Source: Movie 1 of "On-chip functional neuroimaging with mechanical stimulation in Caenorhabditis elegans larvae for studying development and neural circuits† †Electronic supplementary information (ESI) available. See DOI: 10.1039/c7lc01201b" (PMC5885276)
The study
The authors build microfluidic chips whose soft PDMS membranes, driven by air pressure, press on living C. elegans larvae while neurons are imaged, and test how touch neurons behave at early stages.

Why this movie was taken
It is a single recording of the gentle touch neuron ALM in a larva (L2 in the experiments) held in a narrow channel without glue. The neuron expresses GCaMP6m (green, brighter when calcium rises) and RFP (red, a reference to reduce movement artefacts). Left: green and red channels side by side in false colour; white outlines show the tracked neuron (the caption calls it AVM at this point, apparently a slip). Right: the change in green/red ratio (ΔR/Ro) over 0-40 s; a red circle marks the current time. A 1 s anterior press at 20 psi is given at 10 s. 100 ms exposure; no scale bar.

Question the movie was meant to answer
Does calcium in this neuron change with an anterior press at this stage, and if so, when and how?

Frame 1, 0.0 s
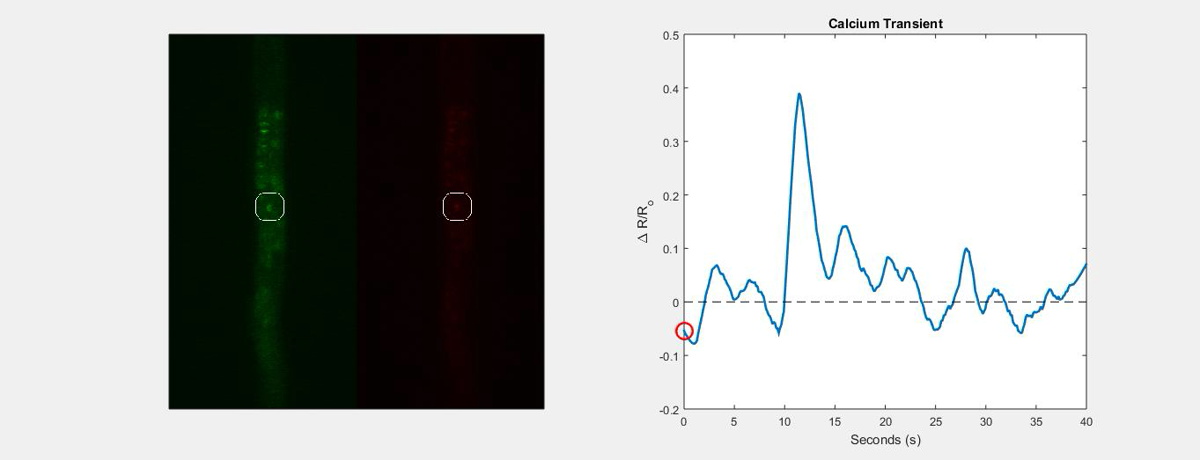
The system is a gentle-touch circuit in a live L2 larva, read out through one of its sensors, ALM. ALM is born in the embryo, so it is already in place at this stage, unlike AVM, which is added after hatching. Its cell body lies near mid-body, and a long process runs forward just under the cuticle. Work in other preparations shows that indenting the skin opens MEC-4/MEC-10 channels along that process. Sodium enters and depolarises the cell, voltage-gated calcium channels then admit calcium, and the neuron helps drive interneurons for backward escape. A one-second anterior press, due at 10 s, tests whether this chain works in a young animal.

For now ALM is unstimulated and near its resting calcium level. Its soma is a small, dim GCaMP6m spot inside the outline, matched by a faint RFP spot, and the ratio sits near −0.05. That slight offset is probably baseline fluctuation: the trace, drawn in advance, wanders between about −0.08 and +0.07 before the press, so a response must exceed this range. The brighter granules elsewhere along the body are probably autofluorescent gut granules rather than active neurons; because they lie close to the soma, they could contaminate the ratio if the larva shifts.

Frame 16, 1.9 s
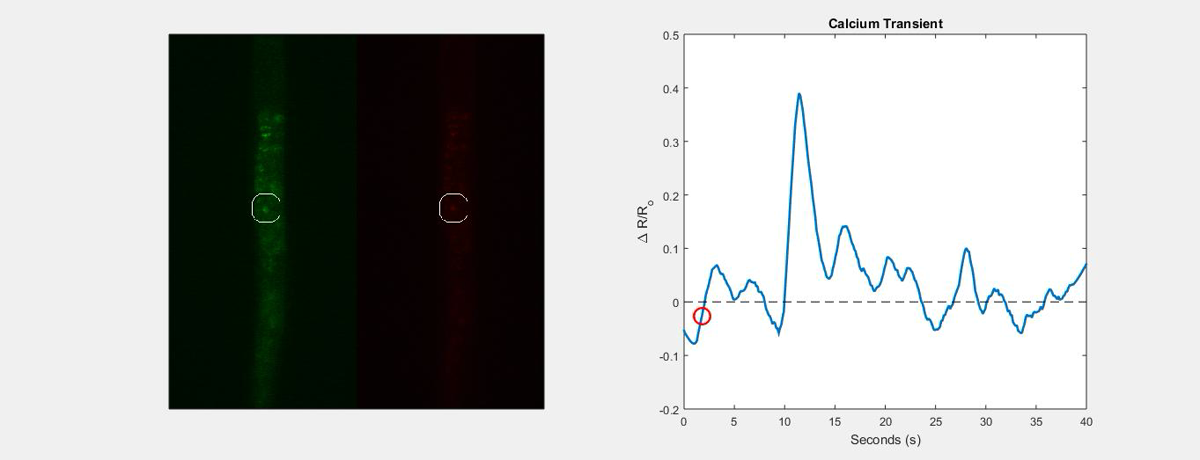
ALM remains at rest while the unglued larva moves slightly around it. The body beyond the soma changes its curve, swinging from one side of the channel toward the other, and the soma shifts a little sideways with it. Body-wall muscles contracting and relaxing on opposite sides probably drive this small bend, so the narrow channel restrains the animal without paralysing it.

ALM's ratio dips to about −0.08 near 1 s, then climbs to about −0.03, still inside the pre-press range. Its soma stays a dim spot in both GCaMP6m and RFP, with no flash to suggest a calcium transient. The drift could be a small real calcium change, perhaps from skin strain during bending. Incomplete motion correction as the soma moves against the glowing tissue is at least as likely, and this interval cannot separate them. Up to this point, the gentle self-movement has evoked no clear response in ALM.

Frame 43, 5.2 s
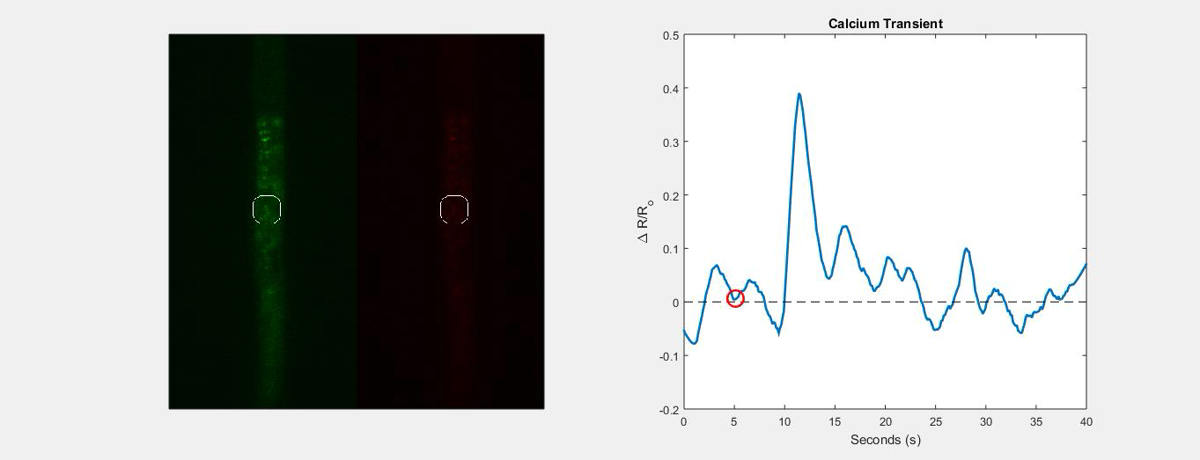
ALM is still unstimulated, and its ratio makes a small rise and fall without any press. It climbs to about +0.07 just after 3 s, then sinks back to nearly zero by 5.2 s, a span of about 0.15 from the trough near 1 s.

A weak calcium entry, perhaps through channels opened by skin strain during the bend, could produce this. However, the soma is no brighter in GCaMP6m as the ratio rises; instead its RFP spot dims by roughly a quarter between about 2 and 3.5 s. A ratio that rises because its reference falls is poor evidence for calcium. By 5.2 s the larva's body has straightened, and the soma spot has lost contrast in both GCaMP6m and RFP. Calcium loss alone would not dim RFP, so the soma has probably shifted in focus or against the surrounding tissue. The ratio should cancel much of that, but not background from nearby granules.

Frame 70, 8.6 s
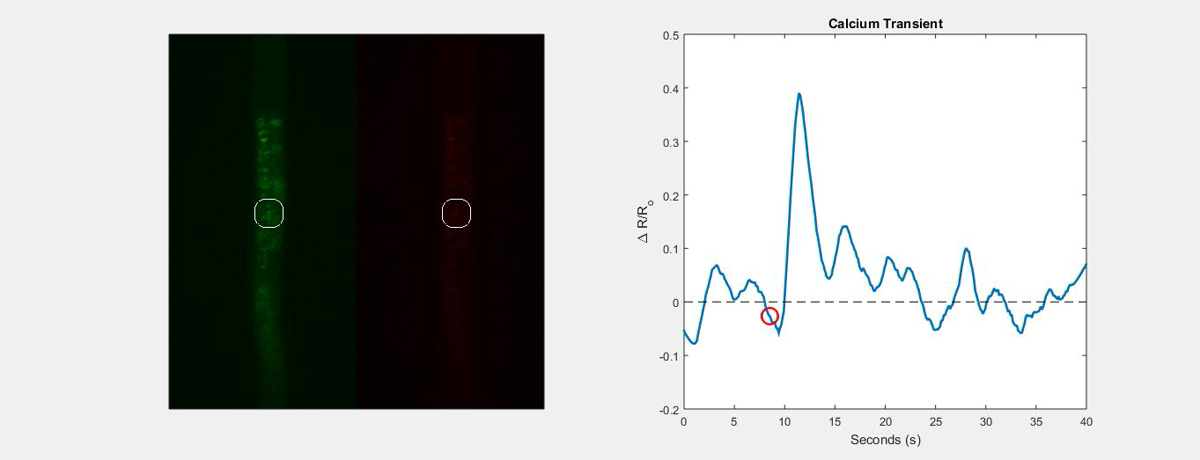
ALM stays unstimulated, and its ratio makes a second, smaller swing: up to about +0.04 near 6.6 s, then down through zero to about −0.03 by 8.6 s. With no press applied, this repeat within the earlier range supports treating such swings as the recording's baseline rather than touch responses.

The soma is easier to see again in both GCaMP6m and RFP at 8.6 s, even though the ratio has fallen. That strengthens the idea that its earlier fading came from a shift in focus or position, not calcium loss. The larva is also bending slightly again behind the soma, and the soma moves a little with it, so muscle activity continues in the channel. Small strain-driven calcium entry followed by clearance remains possible, but changing tissue background could give the same slow swing. ALM therefore approaches the press near or slightly below its average ratio, with no sign of an ongoing transient.

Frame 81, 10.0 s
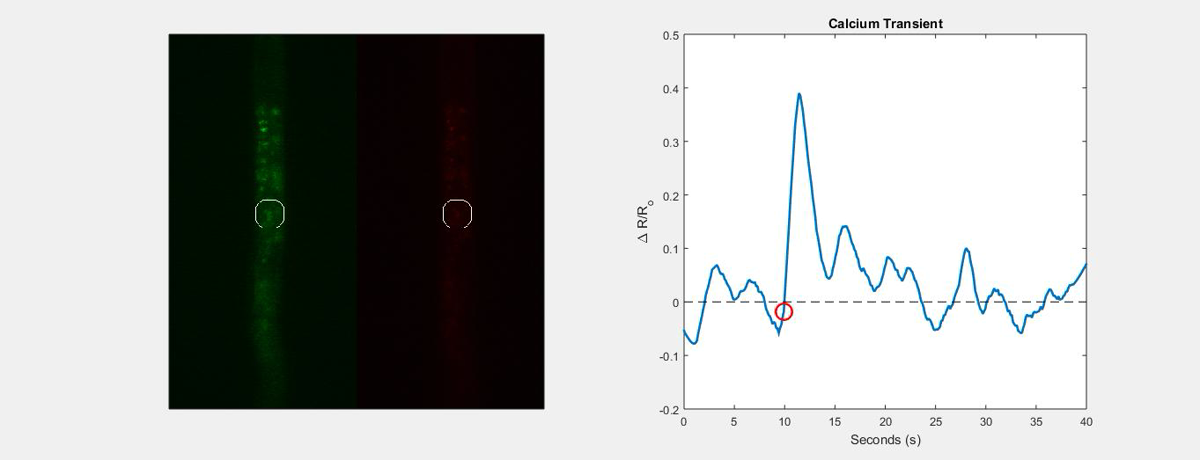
ALM reaches the nominal press time still near resting calcium, but its ratio has just turned upward. It sinks to about −0.06 at 9.5 s, then climbs to about −0.02 by 10.0 s. That rise is no faster than the unprompted one after 1 s, and the soma shows no GCaMP6m flash, so this is not yet a touch response. The upturn also begins about 0.5 s before the stated press. Smoothing of the trace could explain that lead, as could ordinary drift; ALM need not have anticipated anything.

From about 8.8 s the granular tissue, probably gut, slides away from the soma by about a third of a body width. Glowing tissue on the other side of the soma slides the same way while the soma hardly moves. That pattern fits the gut slipping as a unit past a neuron anchored at the body wall, rather than the larva stretching. By 10.0 s the granules are sharper in both GCaMP6m and RFP channels, which fits tissue entering focus rather than calcium rising. The sliding begins more than a second before the press, so it is probably self-movement.

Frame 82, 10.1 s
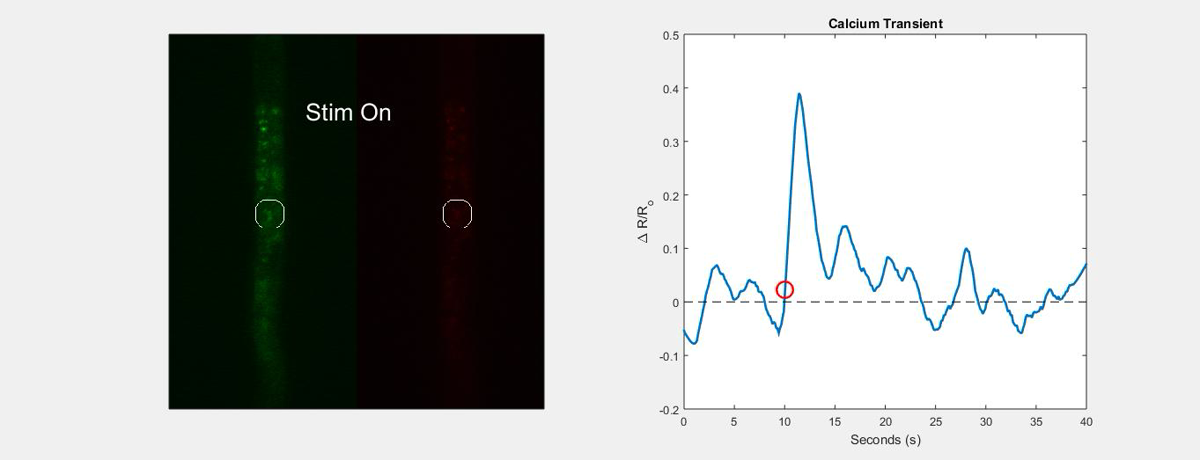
The anterior press is now marked by "Stim On", but ALM itself does not yet visibly respond. Its ratio steps from about −0.02 to +0.02 in 0.1 s, far faster than the earlier unprompted swings, and the trace drawn ahead keeps climbing steeply. Yet the soma is no brighter in GCaMP6m than just before, beyond frame-to-frame noise, and RFP is equally steady. Neither the soma nor the nearby granules shift appreciably, so the membrane has probably not yet pushed on the body enough to move tissue.

The early step is therefore probably the foot of a touch response spread backward by smoothing of the trace over roughly a second. Touch channels open within milliseconds in adult recordings, and a press on the anterior process would be expected to depolarise ALM and open calcium channels at the soma. The trace cannot date that first entry of calcium here; the soma's own brightness is the better clock, and it still reads rest.

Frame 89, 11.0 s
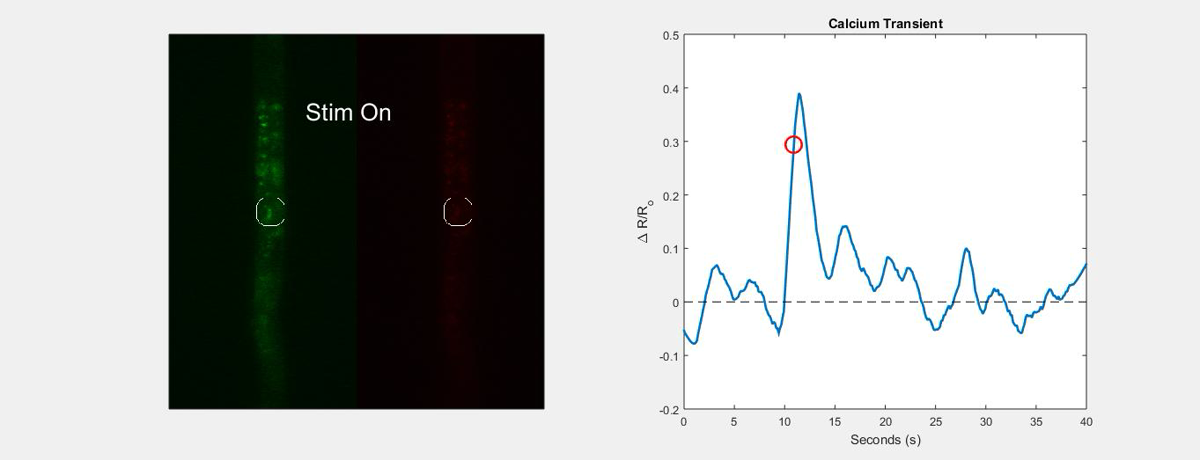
ALM is now clearly responding to the press: calcium accumulates in its soma. The press first shows as movement, when tissue blurs at about 10.4 s and the granules move a further 4–5% of the distance between their far end and the soma, away from it, by 10.6 s. The soma starts to brighten in GCaMP6m at about 10.75 s, roughly 0.6 s after "Stim On" appears, and by 11.0 s it stands about twice as far above its surroundings. RFP does not change. The upper granules keep the same GCaMP6m-to-RFP balance, so the rise is not a general change in light or focus. A patch of tissue beside the soma does brighten by about a fifth in the GCaMP6m channel alone, so background may add a little.

The ratio climbs from +0.02 to about +0.29, passing the earlier maximum between 10.2 and 10.4 s. Its steady slope, about 0.3 per second, is mostly smoothing of a faster rise, and its smoothness says nothing about movement: the tracking outline slips off-centre for about three frames around 10.6 s. In adult recordings, touch-channel current adapts quickly during a held indentation. Calcium entering through voltage-gated channels faster than pumps remove it, and GCaMP6m's binding kinetics, could make the signal outlast that current.

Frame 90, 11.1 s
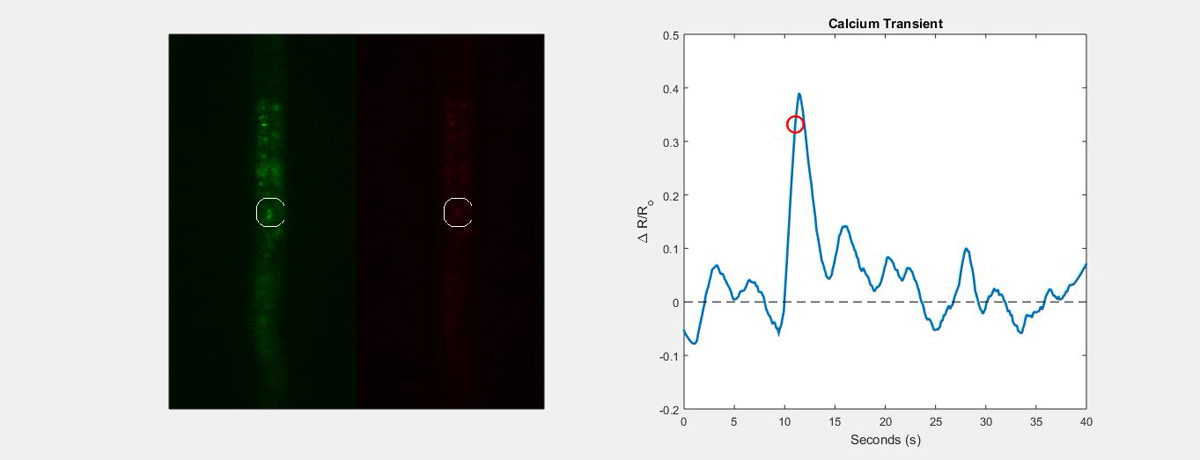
ALM's calcium signal keeps rising as the press ends: "Stim On" has disappeared, yet the ratio climbs from about +0.29 to +0.33 in 0.1 s, no slower than during the press. The soma remains a distinct GCaMP6m spot with only faint RFP. Neither it nor the nearby granules shift appreciably, so tissue springing back is a poor explanation for this step.

A rise that continues past the label need not mean that touch channels are still open. Calcium channels may stay open briefly while the cell repolarises, and GCaMP6m reports calcium with a lag that trace smoothing could extend. The membrane may also deflate more slowly than the label suggests. In adult recordings, touch channels open again when an indentation is released, so a second pulse of current could be adding calcium here. No separate step marks one, and the trace drawn ahead peaks only near 11.5 s, at about +0.39.

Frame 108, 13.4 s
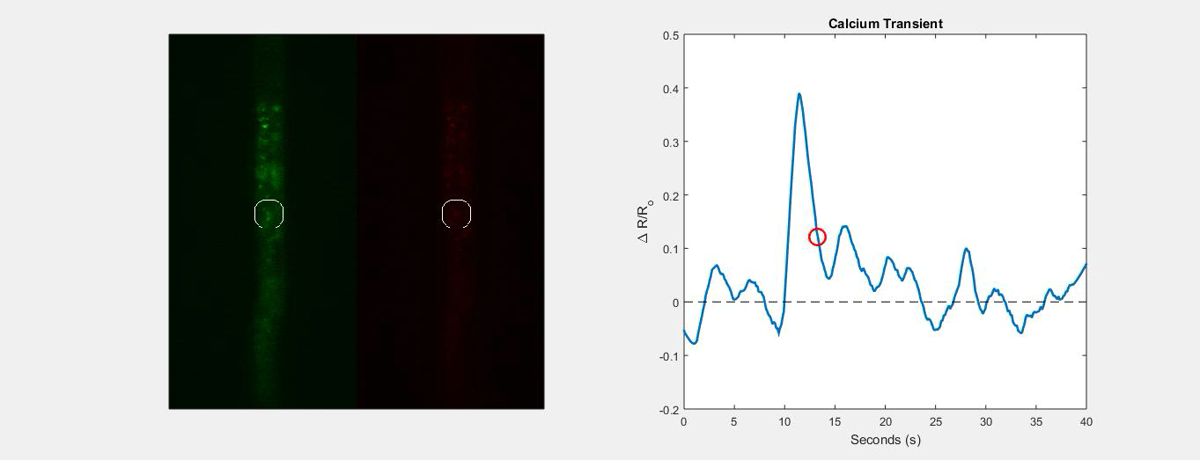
ALM has passed its peak and is now clearing calcium after the press. Its ratio tops out near +0.39 at 11.5 s, about 0.4 s after "Stim On" disappears, then falls to about +0.12 by 13.4 s. The soma fades in GCaMP6m while RFP stays faint throughout, and it shifts only slightly, so falling calcium explains the decline better than movement.

The peak marks where removal overtakes entry, after allowing for sensor lag and smoothing. As the cell repolarises, its calcium channels probably close, leaving membrane pumps, exchangers and internal stores to remove the excess. The ratio falls at about 0.15 per second, roughly half the speed of the rise, taking about 1.4 s to halve. GCaMP6m's slow calcium release and smoothing probably stretch this, so it is not a direct measure of pump speed. ALM remains above its pre-press maximum of +0.07, so recovery is incomplete.

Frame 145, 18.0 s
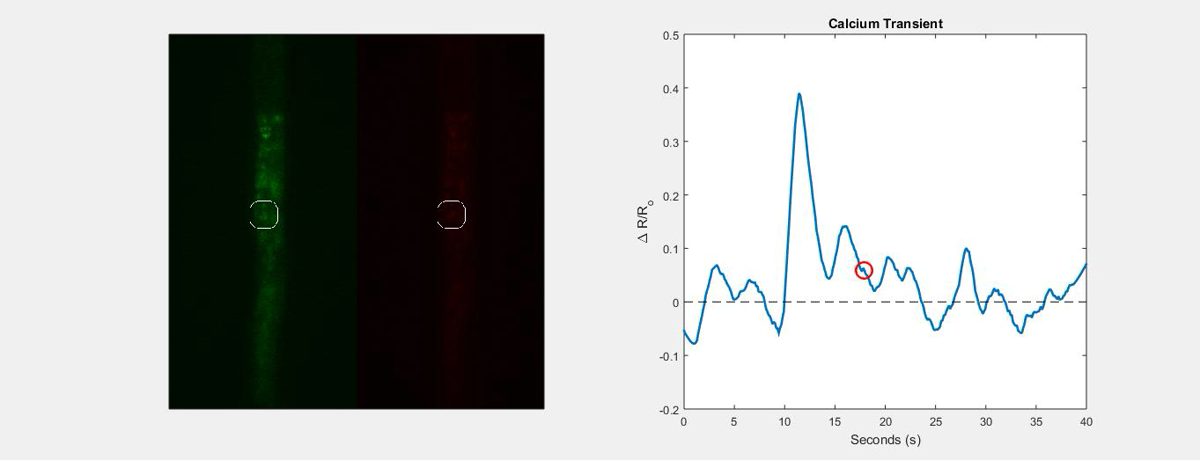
ALM brings its touch-evoked calcium back into the resting range, then its ratio shows a smaller rise without another press. The ratio drops below the earlier resting maximum of +0.07 by 14.1 s, bottoms near +0.045 around 14.5 s, climbs to about +0.14 near 16 s, and falls to +0.06 by 18.0 s. "Stim On" does not return.

This second peak is higher than any before the press, but the soma spot does not brighten in GCaMP6m with it. Its contrast in both GCaMP6m and RFP declines instead. The soma and the tissue around it jump a short way along the channel near 15.4 s, and the patch beside the soma grows brighter in the GCaMP6m channel at the same moment. The rise is therefore probably changing focus and background rather than calcium re-entry, although a small entry cannot be excluded. From about 17.7 s the gut begins to slide quickly back toward the soma. The blur of granules and soma at 18.0 s is probably smearing from that movement within each exposure, so the image cannot settle ALM's calcium level there.

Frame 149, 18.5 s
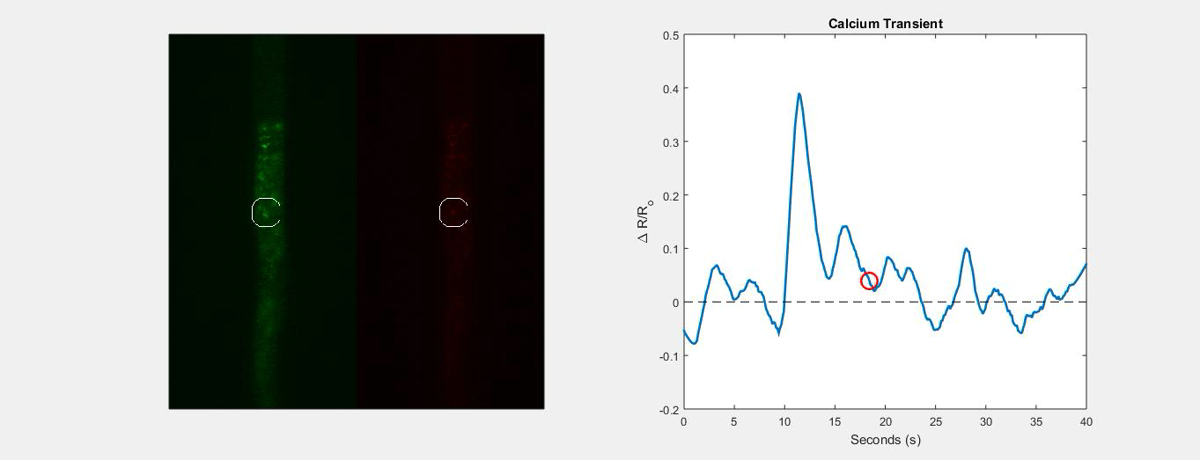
ALM stays in its resting calcium range, and its ratio slips only from about +0.06 to +0.04 while the tissue around it moves quickly. The soma becomes a sharper, brighter spot in both GCaMP6m and RFP even as the ratio falls. RFP does not sense calcium, so the neuron has probably come back into focus, or stopped smearing within each exposure. Brightness in GCaMP6m alone would mislead here.

The granular tissue slides toward the soma by about a third of a body width and nearly stops by about 18.4 s, sharpening as it slows. Tissue on the far side of the soma slides the same way by a similar amount, while the soma itself stays almost in place. That fits the gut slipping past a neuron anchored at the body wall better than a shortening of the whole body. It largely undoes the opposite slide that preceded the press. This fast, extensive internal movement comes with no rise in ALM's ratio, so gut movement of this kind does not by itself produce a touch-like response.

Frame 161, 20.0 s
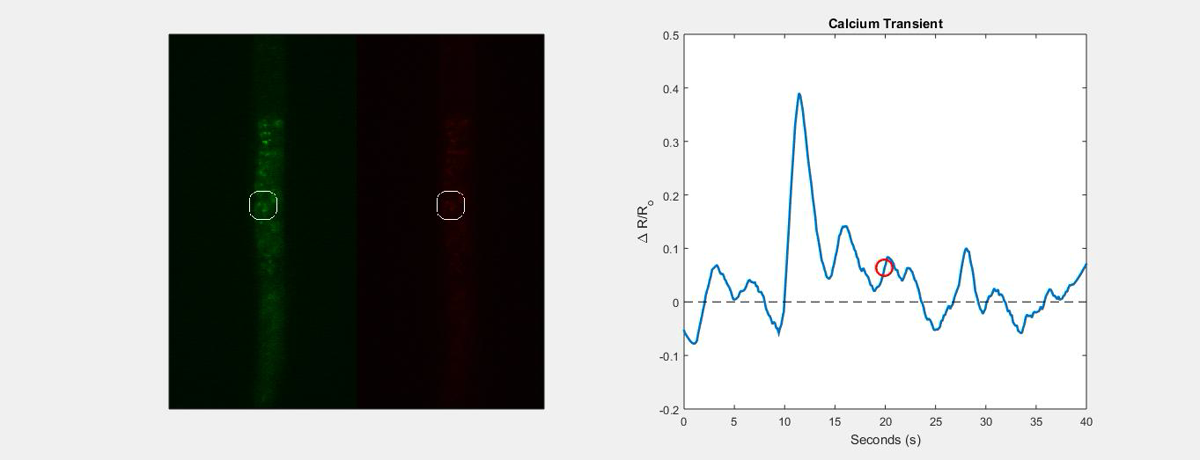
ALM finishes its second post-press swing and begins another small rise, again without "Stim On". Its ratio bottoms near +0.02 at 19.0 s, the lowest since the press, then climbs slowly at first and faster after 19.5 s to about +0.065 at 20.0 s. Even that faster part, about 0.07 per second, is well below the 0.3 per second during touch, so a new touch response is unlikely.

The trough is lower than the one at 14.5 s, but still above the negative troughs before the press. ALM may therefore be slowly clearing a small calcium residue, although baseline drift could look the same.

The larva's body behind the soma begins to straighten, and soma and granular tissue slide a short way along the channel together, so the gap between them ends almost as it began. The tracking outline jitters around the soma on the way. The soma looks no brighter in GCaMP6m than at 18.5 s. Strain-driven calcium entry is possible, but imperfect tracking or focus could explain this rise equally well.

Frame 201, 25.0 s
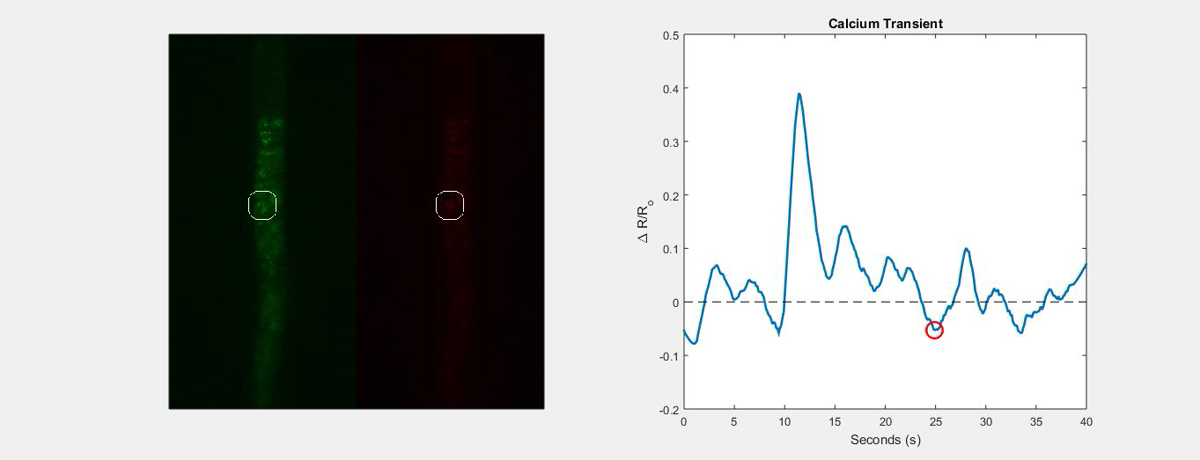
ALM brings its ratio back below zero for the first time since the press, so no touch-evoked calcium remains detectable. After peaks of about +0.085 near 20.3 s and +0.065 near 22.3 s, it crosses zero around 23.7 s and reaches about −0.05 by 25.0 s, without "Stim On". This matches the pre-press troughs. Successive troughs have fallen from +0.045 to +0.02 to −0.05, which fits slow removal of a small residue on top of the usual swings, but drift could give the same sequence.

The final drop is fastest from about 23 to 24 s, near 0.07 per second, about half the speed of the main clearance. The larva's body beyond the soma starts to bend again by 23.4 s, and the soma moves slightly sideways. The bend at 8.6 s also came with a falling ratio, so posture may be changing the skin strain on ALM or, at least as plausibly, the tissue background. The soma is distinct near 20.9 s but harder to pick out by 25.0 s, so focus probably changes too.

